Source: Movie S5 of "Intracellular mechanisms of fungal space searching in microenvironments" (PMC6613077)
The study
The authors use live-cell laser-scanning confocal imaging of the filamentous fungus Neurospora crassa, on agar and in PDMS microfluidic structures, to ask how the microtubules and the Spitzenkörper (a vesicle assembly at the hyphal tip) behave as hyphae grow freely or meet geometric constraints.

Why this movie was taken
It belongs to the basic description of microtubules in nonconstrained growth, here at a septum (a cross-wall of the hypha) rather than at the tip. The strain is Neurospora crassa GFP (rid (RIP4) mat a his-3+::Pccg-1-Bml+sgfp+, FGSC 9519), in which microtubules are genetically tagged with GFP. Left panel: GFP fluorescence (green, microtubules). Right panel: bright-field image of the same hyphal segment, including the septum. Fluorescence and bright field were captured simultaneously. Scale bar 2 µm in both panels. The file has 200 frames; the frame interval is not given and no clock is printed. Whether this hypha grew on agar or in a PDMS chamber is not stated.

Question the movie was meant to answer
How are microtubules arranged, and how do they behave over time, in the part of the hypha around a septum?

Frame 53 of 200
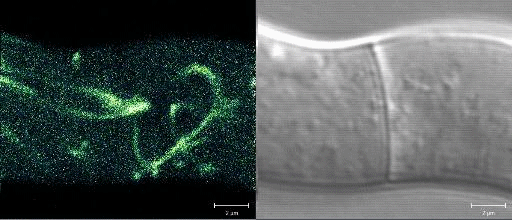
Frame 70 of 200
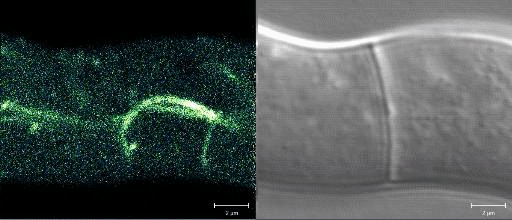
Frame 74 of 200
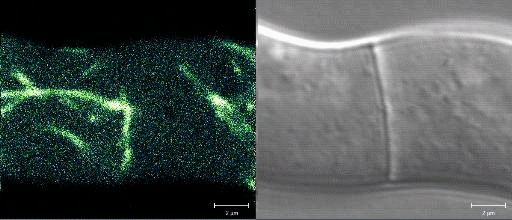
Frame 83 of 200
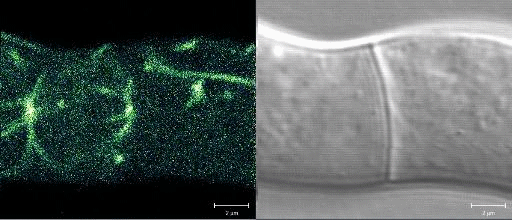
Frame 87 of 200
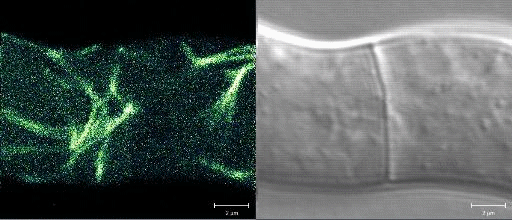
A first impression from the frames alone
Moving bright nodes with radiating arms may be nucleus-borne asters rather than accidental crosslinks. Seen: many networks have a compact bright node with several arms that moves as a unit. At 52 and 160 rounded tubulin-poor areas about 2 µm wide lie near such nodes or are framed by filaments. Known: the spindle pole body on the nuclear envelope is a main microtubule-organizing site in fungi, and nuclei travel between Neurospora compartments. Inference: some nodes could be spindle pole bodies on travelling nuclei, so each burst of polymer may accompany nuclear traffic. The notes treated nodes mainly as bundling or gathering points. No nuclear marker is present, and the dark areas could be vacuoles.

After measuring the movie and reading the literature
Moving microtubule junctions look like bundles, not nuclei
In this one fungal hypha, bright many-armed microtubule knots appear on both sides of the cross-wall, but only 2 of 35 round dark bodies beyond the wall have such a knot at their edge, no more than by chance, so the idea that the knots ride on nuclei is not supported, although no nuclear marker exists to rule it out.

The decisive test, a nuclear or spindle-pole marker, does not exist for this movie. What follows concerns one hypha and one septum.

Microtubules on both sides of the septum form sparse, fast-changing networks. The first reader saw bright nodes with radiating arms near dark rounded areas, and proposed that some nodes are spindle pole bodies on travelling nuclei.

Both ingredients are seen. Three- or four-armed points are visible in the named frames; a detector finds 274 instances in 133 of 200 frames, though bright maxima are no richer in arms than random points on polymer. Motion as a unit is seen in short runs such as 42-45, but tracking holds only 17% of 53 nodes above chance. Rounded tubulin-poor bodies are real, 38 strong instances of median 1.4 µm, 35 of them beyond the septum; at 71 and 78-82 one matches a rimmed body in bright field.

The link between the two was not found. Only 2 of 35 voids have a three-armed node at their edge, as expected by chance (P = 0.37). With two or more arms the figure is 29% against 19% (P = 0.12), a non-significant lean towards the proposal. Bright planted asters are recovered 81-87% of the time, dim ones 3-29%; deep planted voids beside left-side nodes 98 of 121, shallow ones 51 of 117. A general link with bright asters and deep voids would have shown; a faint or rare one might not. If the dark bodies are vacuoles, this test says nothing about nuclei.

Arm geometry fits an ordinary reading. In 177 of 236 three-armed nodes (75%), two arms are nearly in line, against 57% for random-direction asters planted in the same frames and read by the same detector. Random three-armed points on polymer give 62%, so straightness is partly a network property. At 42-48 a branched network meets the pore and a bright mass appears beyond it, without a visible void. I infer that many nodes are joined or crossing bundles. Cross-linking, carriage by flow and nucleation are untested; overlap in depth explains some.

Three other movies show longitudinal bundles without such stars, but none was seen to show a septum. The paper says longitudinal order is interrupted at the septum; Fig. S9 averages all frames, and Fig. S33 shows membrane stain only. Bundles and accumulation at septal pores are already described in Neurospora; the paper on bulk flow moving nuclei could not be read. The observation partly stands; the nuclear-aster interpretation is unsupported, not excluded.

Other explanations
1. Spindle pole bodies on travelling interphase nuclei, for a meaningful minority of nodes (about 13%). For: the spindle pole body is described as Neurospora's principal organizing centre and gamma-tubulin-GFP as located there; pores are described as clear for streaming and large organelles; a non-significant lean at 2+ arms and shorter median distance. Against: 2 of 35 voids in contact, P = 0.37. Escape routes: nuclei outside the optical section, shallow voids (about half missed), dim asters (mostly missed).

2. Chance overlaps in depth of unlinked filaments as the main cause (about 15%). For: hypha about 8 µm wide; arm counts no higher than on random polymer; crossings also give straight pairs. Against: a junction shifting with its side arm at 42-45, one example.

3. Mitotic spindles (few per cent): Fig. 2A marks them as short bright bars; the nodes are multi-armed.

4. Dark bodies: vacuole or endosome versus nucleus. The bright-field rim at 71 and 78-82 leans to a vacuole, about 60:40; both exclude tubulin. If they are vacuoles, the void test does not address nuclei at all, and the nuclear idea is merely unsupported.

5. Artefact: existence of nodes and voids is secure; distortion of moving objects during a scan of 0.75-23 s remains possible.

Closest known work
Nearest opened: PMC3741187 (MTB-3/EB1 in N. crassa). Same: organism, tubulin-GFP, bundled microtubules, comet accumulation around nuclei, lasting accumulation at the septal pore where microtubules are trapped during septation. Differs: no drifting multi-armed nodes in the passages read. Left as new: only a description of such nodes near one septum, with straight-paired arms.

PMC10823093 (opened): spindle pole body as principal organizing centre; gamma-tubulin and MZT-1 at it, APS-2 at it and septa; cites 'N. crassa has two kinds of MTOCs', which I could not read. Proteomics, no node imaging.

PMC2694278 (opened): septal pores kept clear for streaming; no microtubule nodes.

PMC2794216 (bulk flow propels nuclei in mature Neurospora hyphae): probably most relevant; attempted, not available, known only from citations.

PMC10124863 (1-3 µm prevacuolar compartments, hyphal tips): search abstract only.

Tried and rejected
Void-node contact with time-shifted null: no association. Planted asters: dim ones missed. Planted voids: shallow ones about half missed. Rigid patch tracking: cannot follow most nodes at this interval, so neither proves nor refutes unit motion. Enrichment of arms at bright maxima: none. Arm-sum rule: not diagnostic. Unmatched straightness null (47%) replaced by matched spacing (53%) and planted asters (57%). Scale bar auto-read failed; 34 px = 2 µm read by eye, a few per cent error. Searches for Ashbya pole-body microtubules and Neurospora nuclear transport gave no direct match.

